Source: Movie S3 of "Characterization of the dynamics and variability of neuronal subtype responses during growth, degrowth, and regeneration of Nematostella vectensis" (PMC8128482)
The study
The authors follow identified types of neurons in living sea anemones (Nematostella vectensis, NvLWamide-like::mCherry reporter line) as the animals are fed, starved, or cut across the body and left to regenerate, and they test the animals' behaviour.

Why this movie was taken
It is part of the feeding tests on cut animals. One polyp is filmed 7 days after its oral part (the end with the mouth and tentacles) was cut off; it was not fed in between. Live brine shrimp (Artemia, freshly hatched, 5-10 in the methods) were added to its dish of Nematostella medium. No paralytic was used. Single view in transmitted light; no fluorescence is shown, so colours and dark areas are not marker signals. The size class and exact cut position of this individual are not stated. The caption gives 8 s and 100 frames/second, but how this relates to real time is unclear; no clock or scale bar is visible.

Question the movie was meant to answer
How does the animal respond to live prey 7 days after amputation?

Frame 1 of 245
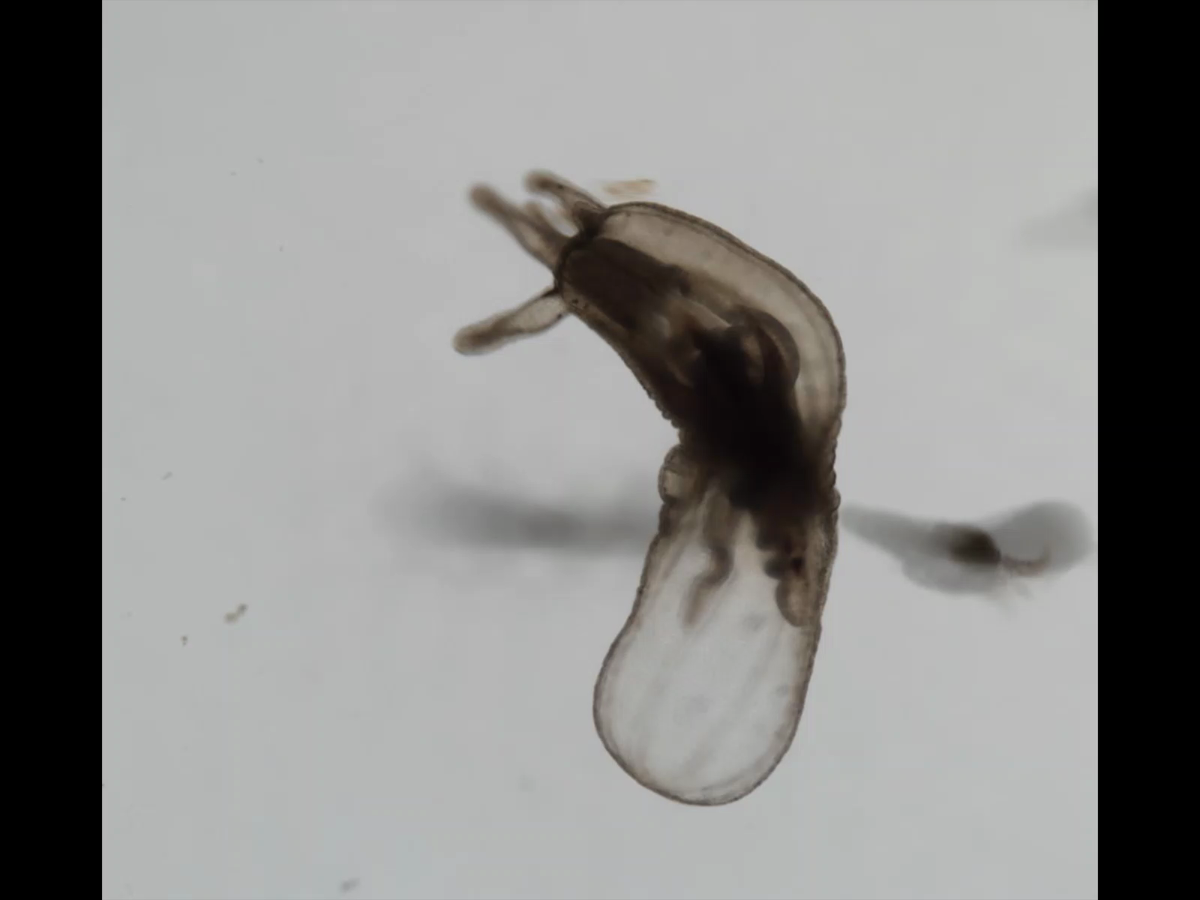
This polyp has a working-looking oral end again 7 days after losing its own: at least three tentacles extend from a rebuilt head, and a thick, dark pharynx runs inward from the mouth. Other work finds mouth, pharynx, tentacles and muscle largely restored, and feeding possible, by about 4 days (PMC3553063). Below the pharynx, the mesenteries, folds of gut tissue carrying digestive cells, longitudinal retractor muscles and, in mature animals, gonads, crowd the mid-column. Their density is probably overlapping tissue rather than a meal, since the animal was not fed after the cut.

Two thin epithelia surround a fluid-filled gut cavity that acts as a hydrostatic skeleton, so muscle shortening in one region pushes fluid into another. Here the column is bent, its wall wrinkled and pinched at mid-body, while the clear aboral end is distended and smooth, as expected if local contraction is displacing fluid, possibly during a peristaltic wave.

In intact Nematostella, tentacle cnidocytes sting and hold prey on combined chemical and mechanical cues (PMC7250568), and a diffuse nerve net coordinates tentacle bending, mouth opening and swallowing. The test is whether new oral tissue is wired well enough to do this. The larger out-of-focus bodies near the column are the likelier Artemia; the small sharp streak beside the tentacle bases is much smaller than they are and is probably debris. No tentacle visibly holds prey yet.

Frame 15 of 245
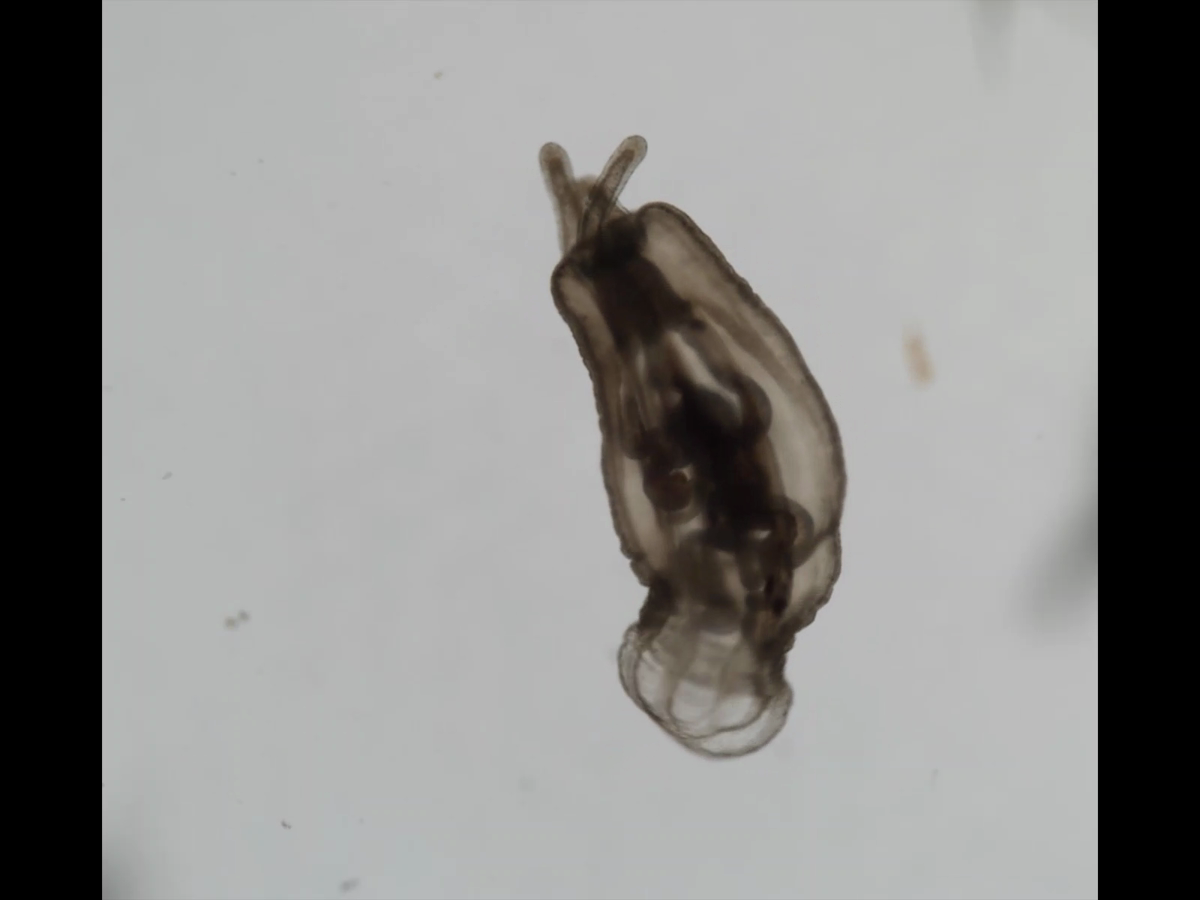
The polyp is driving a peristaltic wave toward its aboral end, which supports the earlier suggestion. The wrinkled constriction slides from mid-body almost to the foot, and the clear aboral chamber creases and loses roughly four-fifths of its clear area as it arrives. The column above widens and the crowded mesenteries spread apart, so gut fluid has probably been pushed orally past the ring. Circular muscle in the gastrodermis likely makes this travelling ring. The column also straightens and shortens, suggesting that longitudinal muscles in the mesenteries are pulling too. A companion recording of a 7-day regenerate with no prey in view shows the same foot-squeezing waves again and again, so this need not be a response to prey.

The tentacles swing forward and bunch together, perhaps only because the head turns as the column straightens. None contacts prey in focus. The large, blurred bodies change place from frame to frame, as swimming Artemia would. Feeding remains untested.

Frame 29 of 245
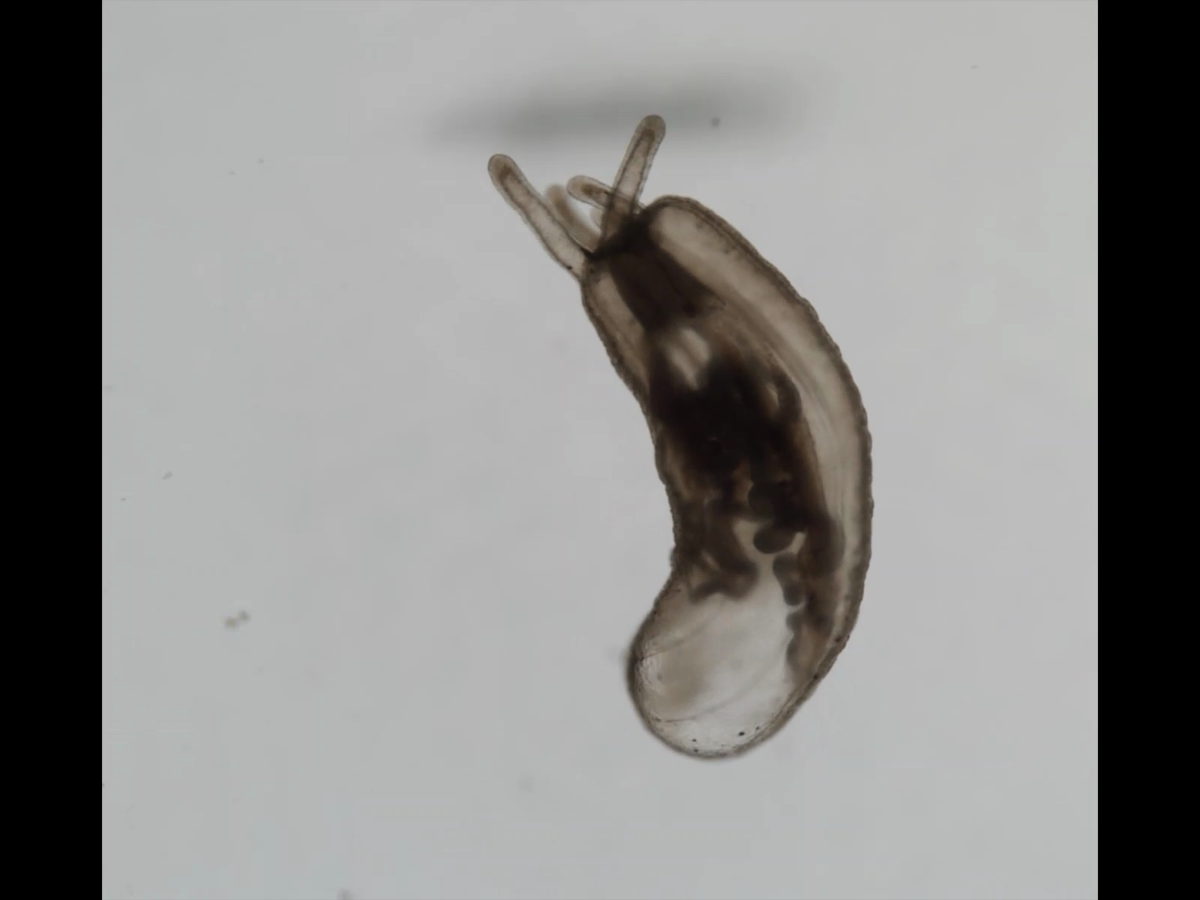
The polyp finishes the peristaltic wave and refills its foot. The constricted aboral chamber first crumples almost completely, then the ring relaxes and the chamber re-inflates into a smooth, clear bulb. As this happens the mid-column narrows and the mesenteries pack together again, so gut fluid has probably flowed back aborally. The squeeze and refill support the hydrostatic-skeleton reading.

The column then bends and lengthens along its outer curve, while its inner side creases. Longitudinal muscles on the concave side are probably more contracted than those opposite, showing that the polyp can regulate tension on its two sides separately.

One tentacle briefly curls and re-extends, and by the end the crown is longer and more spread, with at least four tentacles visible. Tentacle cavities connect to the gut, so fluid pressure plus relaxing longitudinal muscle could explain this. A large blurred body, possibly Artemia, passes near the tips out of focus, but the spreading began before it appeared there and no capture is visible.

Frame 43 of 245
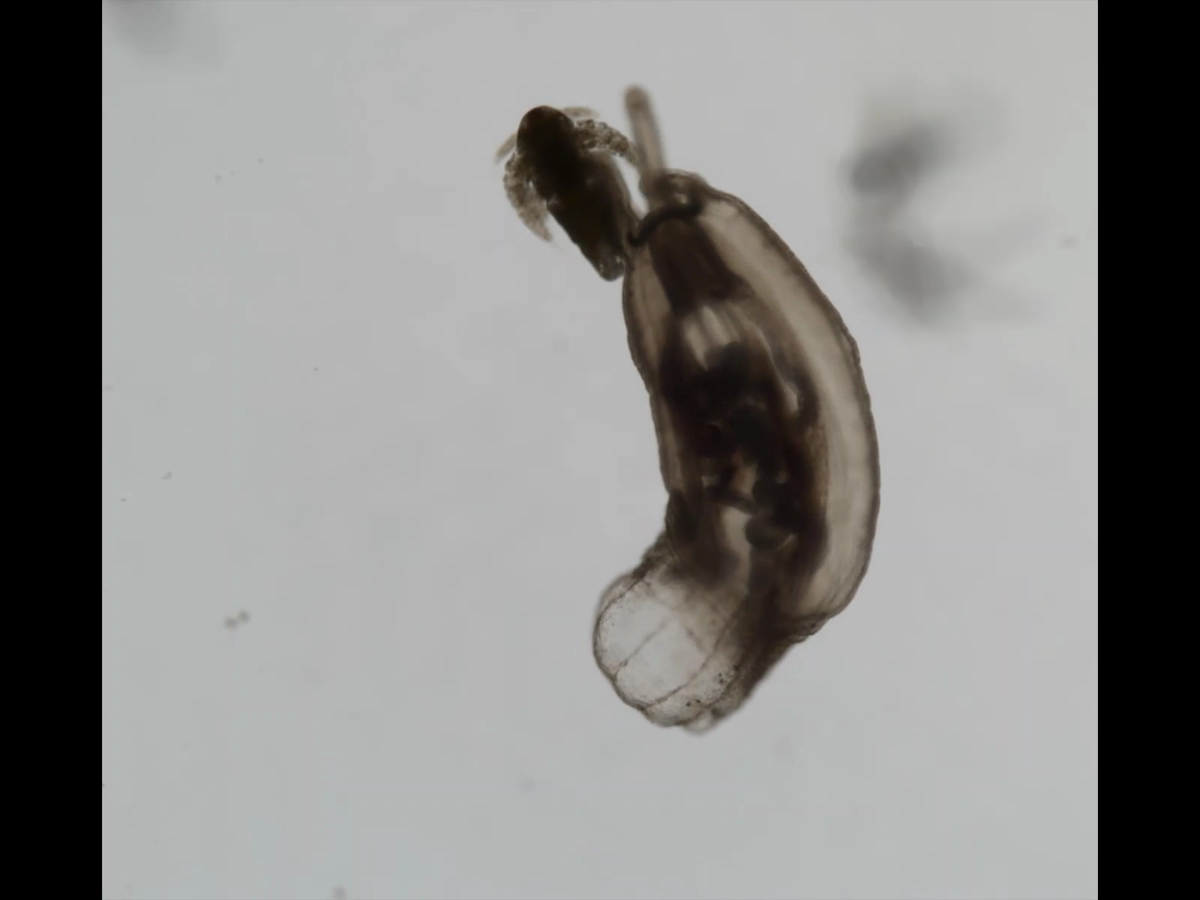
The regenerated crown now meets prey: an Artemia nauplius, with its limbs and dense body in focus, lies against the tentacles beside the mouth. Its appearance supports reading the blurred, fast bodies as Artemia. The tentacles on the prey side are hidden or contracted behind it, while the tentacle on the far side of the mouth shortens to a stub and another stays extended. Nematocysts may have fired and tethered the nauplius, but it arrived only at frame 42, so a chance pass is equally possible until it is seen to stay.

Before contact, one tentacle flinched and re-extended within a few frames, and the crown then drew more upright. Swimming prey nearby may have triggered this, though tentacles also move spontaneously.

Meanwhile the foot tightens again, its clear chamber halving between frames 33 and 43 and its wall bulging between lengthwise creases that probably mark mesentery attachments, where longitudinal muscle pulls. This began well before contact, so it is probably ongoing body-wall activity rather than a response to the catch.

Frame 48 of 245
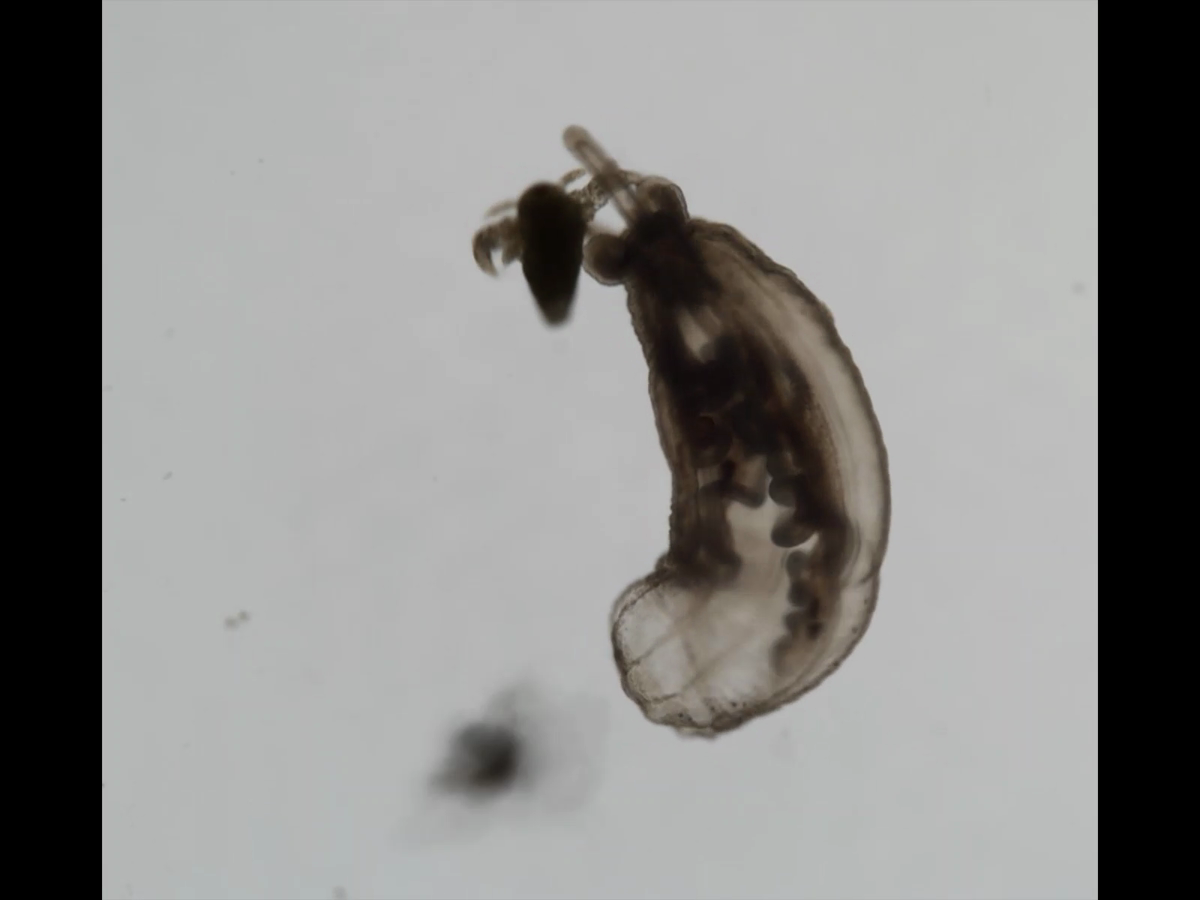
The polyp has very probably caught the nauplius. While other Artemia streak past within a frame or two, this one stays at the crown and travels with the head as it draws back. Its tail end swings away from the column but its limbs still overlap the extended tentacle, so it is probably tethered by a limb, which fits discharged nematocyst threads and makes a chance pass unlikely. The threads themselves are not visible here.

The extended tentacle leans over the prey, while shorter, rounded ones stand out beside the mouth, one of them facing the prey. These are probably contracted tentacles. The oral end pulls back and its wall puckers, suggesting that longitudinal retractor muscles are shortening the upper column, perhaps in response to contact or to the prey's pull.

The foot's constriction opens at the same time and the lower mesenteries spread into separate beaded folds, so gut fluid has probably moved aborally. Neither mouth opening nor swallowing is visible yet.

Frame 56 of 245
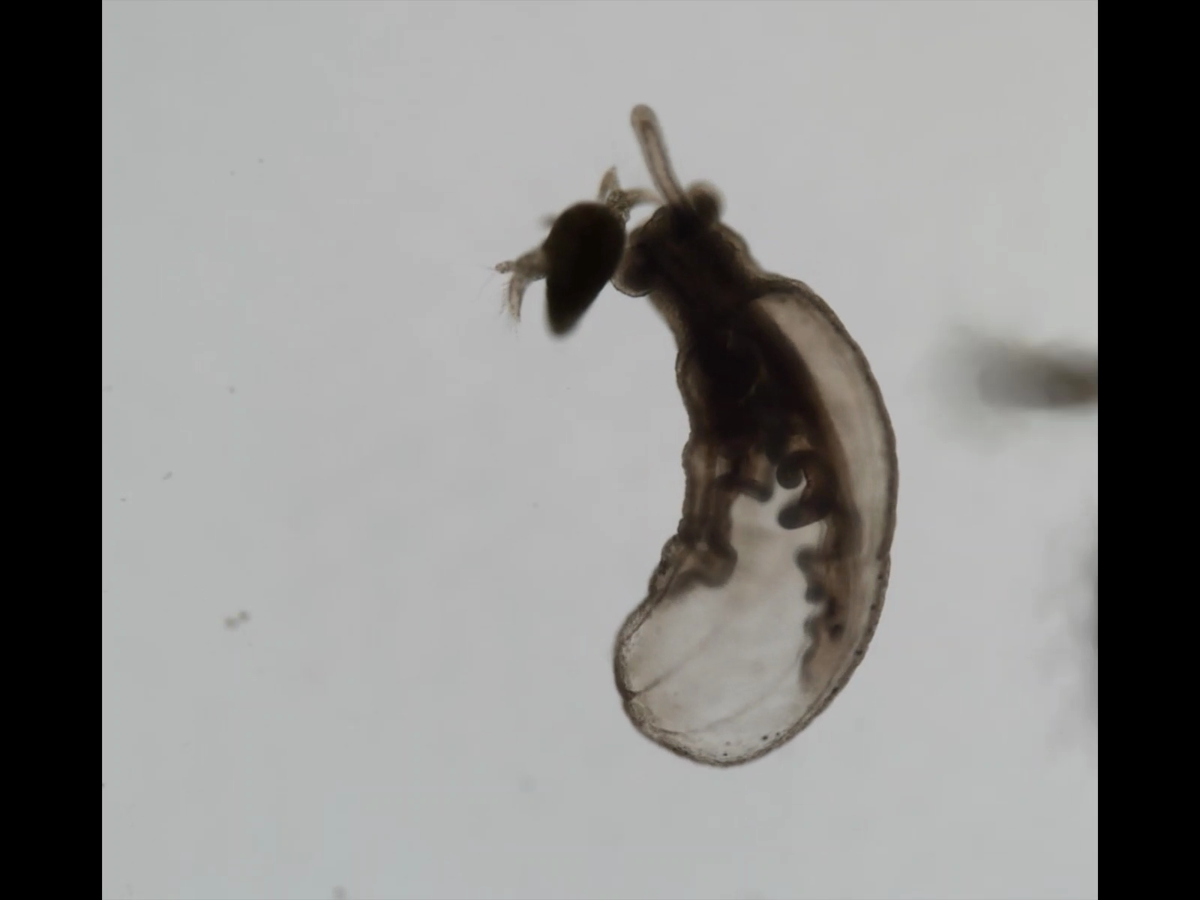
The polyp keeps hold of the nauplius and now squeezes the column just below its tentacles into a narrow neck. The gap in the upper column closes as pharynx and mesenteries pack together, while the foot swells into a smooth, clear bulb. Circular muscle has probably tightened under the head and pushed gut fluid aborally. This could be early handling of the catch or a new peristaltic wave; the timing alone cannot separate them.

The nauplius shifts with the head, its body now against the rounded tentacle and a limb still reaching the crown, which strengthens the case for tethering. Its limbs uncurl gradually and stay sharp while free Artemia blur past, so venom may be weakening it, though restraint would look similar.

The long tentacle swings abruptly off the prey as another Artemia passes its tip, then leans partly back. It may have been touched, pushed by water or moved spontaneously. The mouth has not visibly begun to swallow.

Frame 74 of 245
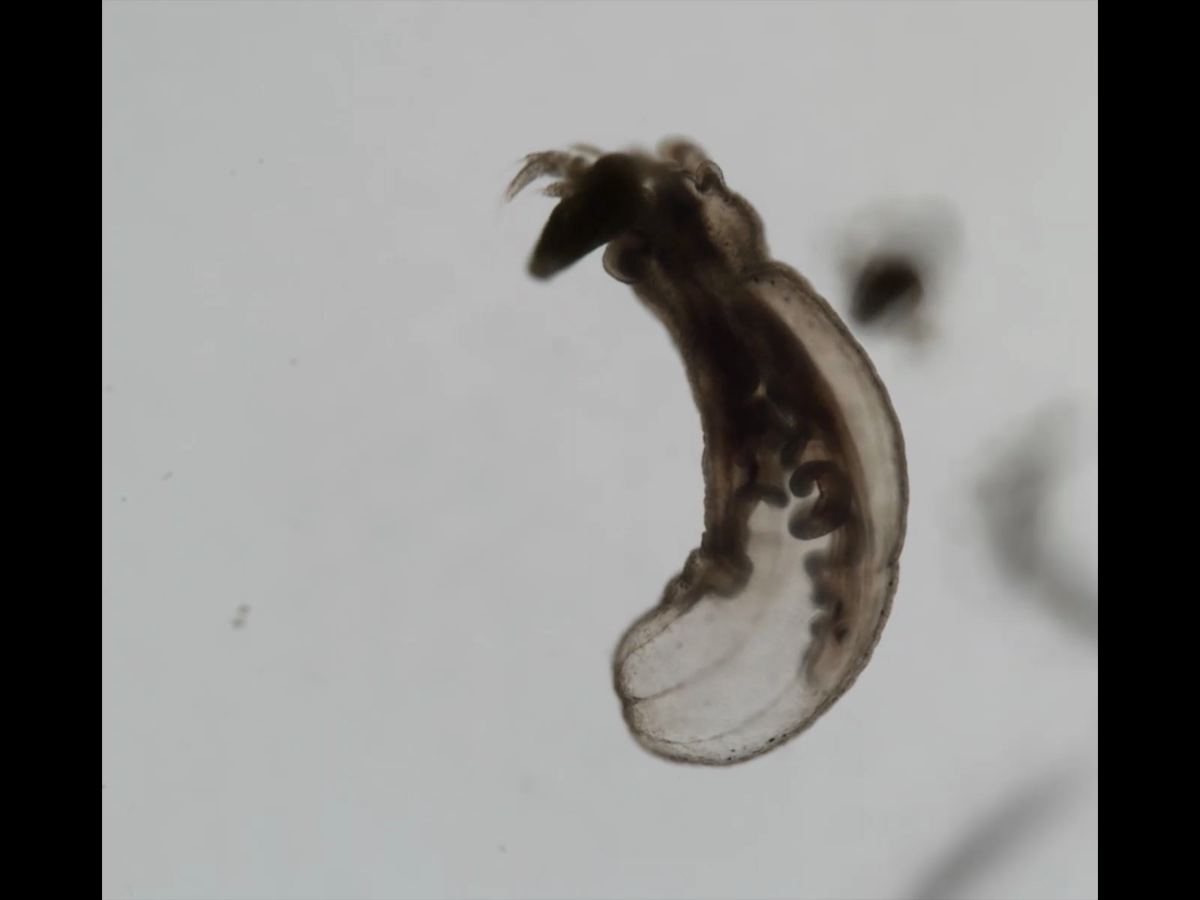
The polyp moves from holding the nauplius to drawing it against its mouth. At first the prey barely shifts at the crown. Then, within a few frames, the long tentacle disappears from its extended position, and the nauplius pivots inward until its body overlaps the oral end. The tentacle has probably shortened by contracting its longitudinal muscle, or folded over the prey out of view; either would help bring food to the mouth, as tentacles do in intact Nematostella. The head also leans toward the prey, while its opposite wall bulges and clears, suggesting stronger contraction on the prey side.

The neck notch stays below the crown instead of travelling, and the foot stays inflated. This weakens the new-peristaltic-wave reading, though the neck is already easing, nearly a fifth wider by frame 74 than at its narrowest, so the squeeze is slow rather than fixed. Meanwhile the inner side of the upper column smooths as the column lengthens slightly.

Regenerated tentacles and head thus appear to act together, but the prey hides the mouth, so opening and swallowing remain unproven.

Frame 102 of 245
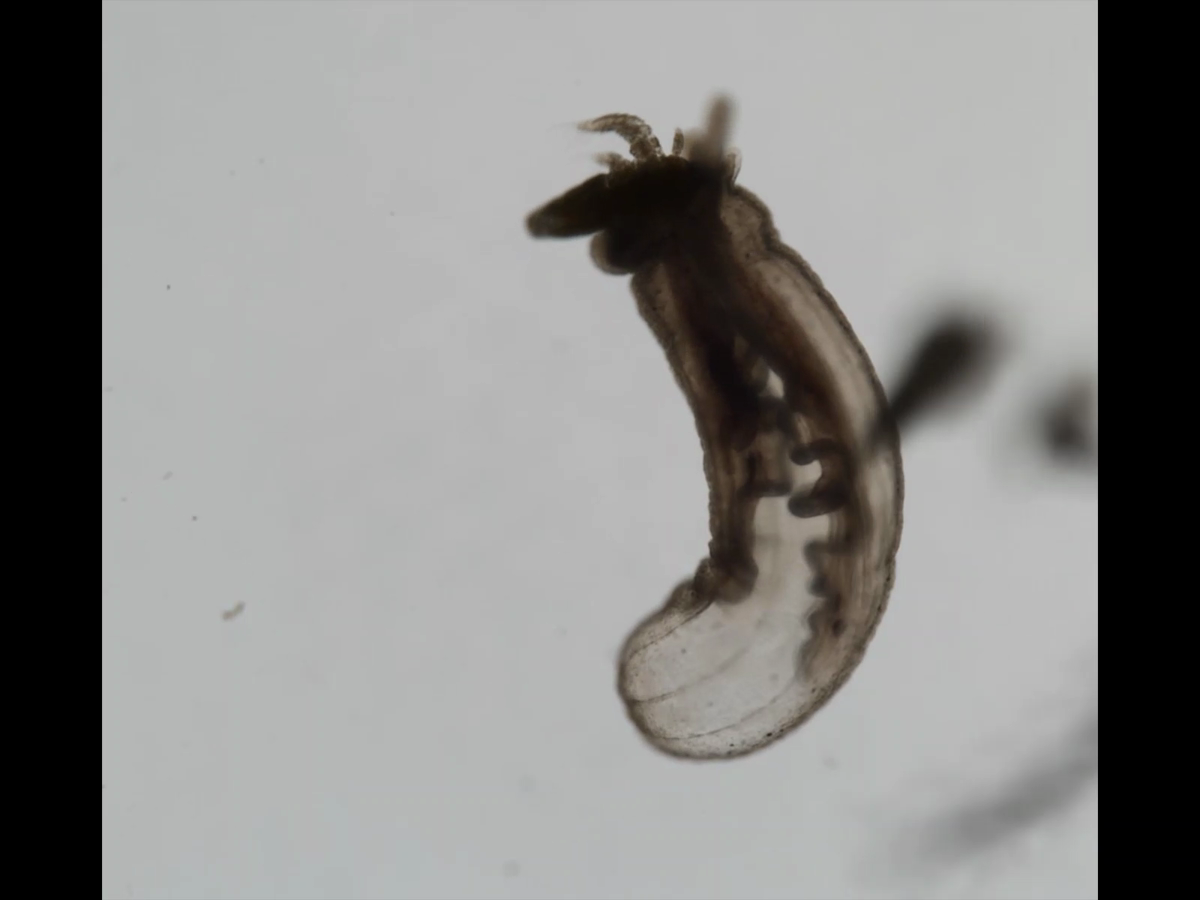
The polyp still grips the nauplius, which now lies more squarely across the regenerated mouth. The prey turns with its outer end still free, from oblique to nearly crosswise, so the crown is repositioning it rather than visibly swallowing it. Its jointed limbs stay sharp and shift only slightly while free Artemia streak past; venom or restraint could explain this.

On the far side of the mouth, a rounded, contracted tentacle swells, then extends quickly into a short finger and swings upright. Its longitudinal muscle has probably relaxed as fluid filled it, while the tentacle beside the prey stays rounded. The tentacles can thus change length independently, although this one does not clearly reach for the prey.

The neck does not simply relax. It widens until about frame 85, tightens again at frames 87-92 as the clear spaces under the crown close, then reopens wider than before by frame 102. A clear gap opens between the mesenteries below at frame 88, just as the neck tightens, so gut fluid squeezed out of the head may have spread them. The foot shrinks only slightly. Head contraction therefore comes in pulses while the prey is handled. Swallowing remains unproven.

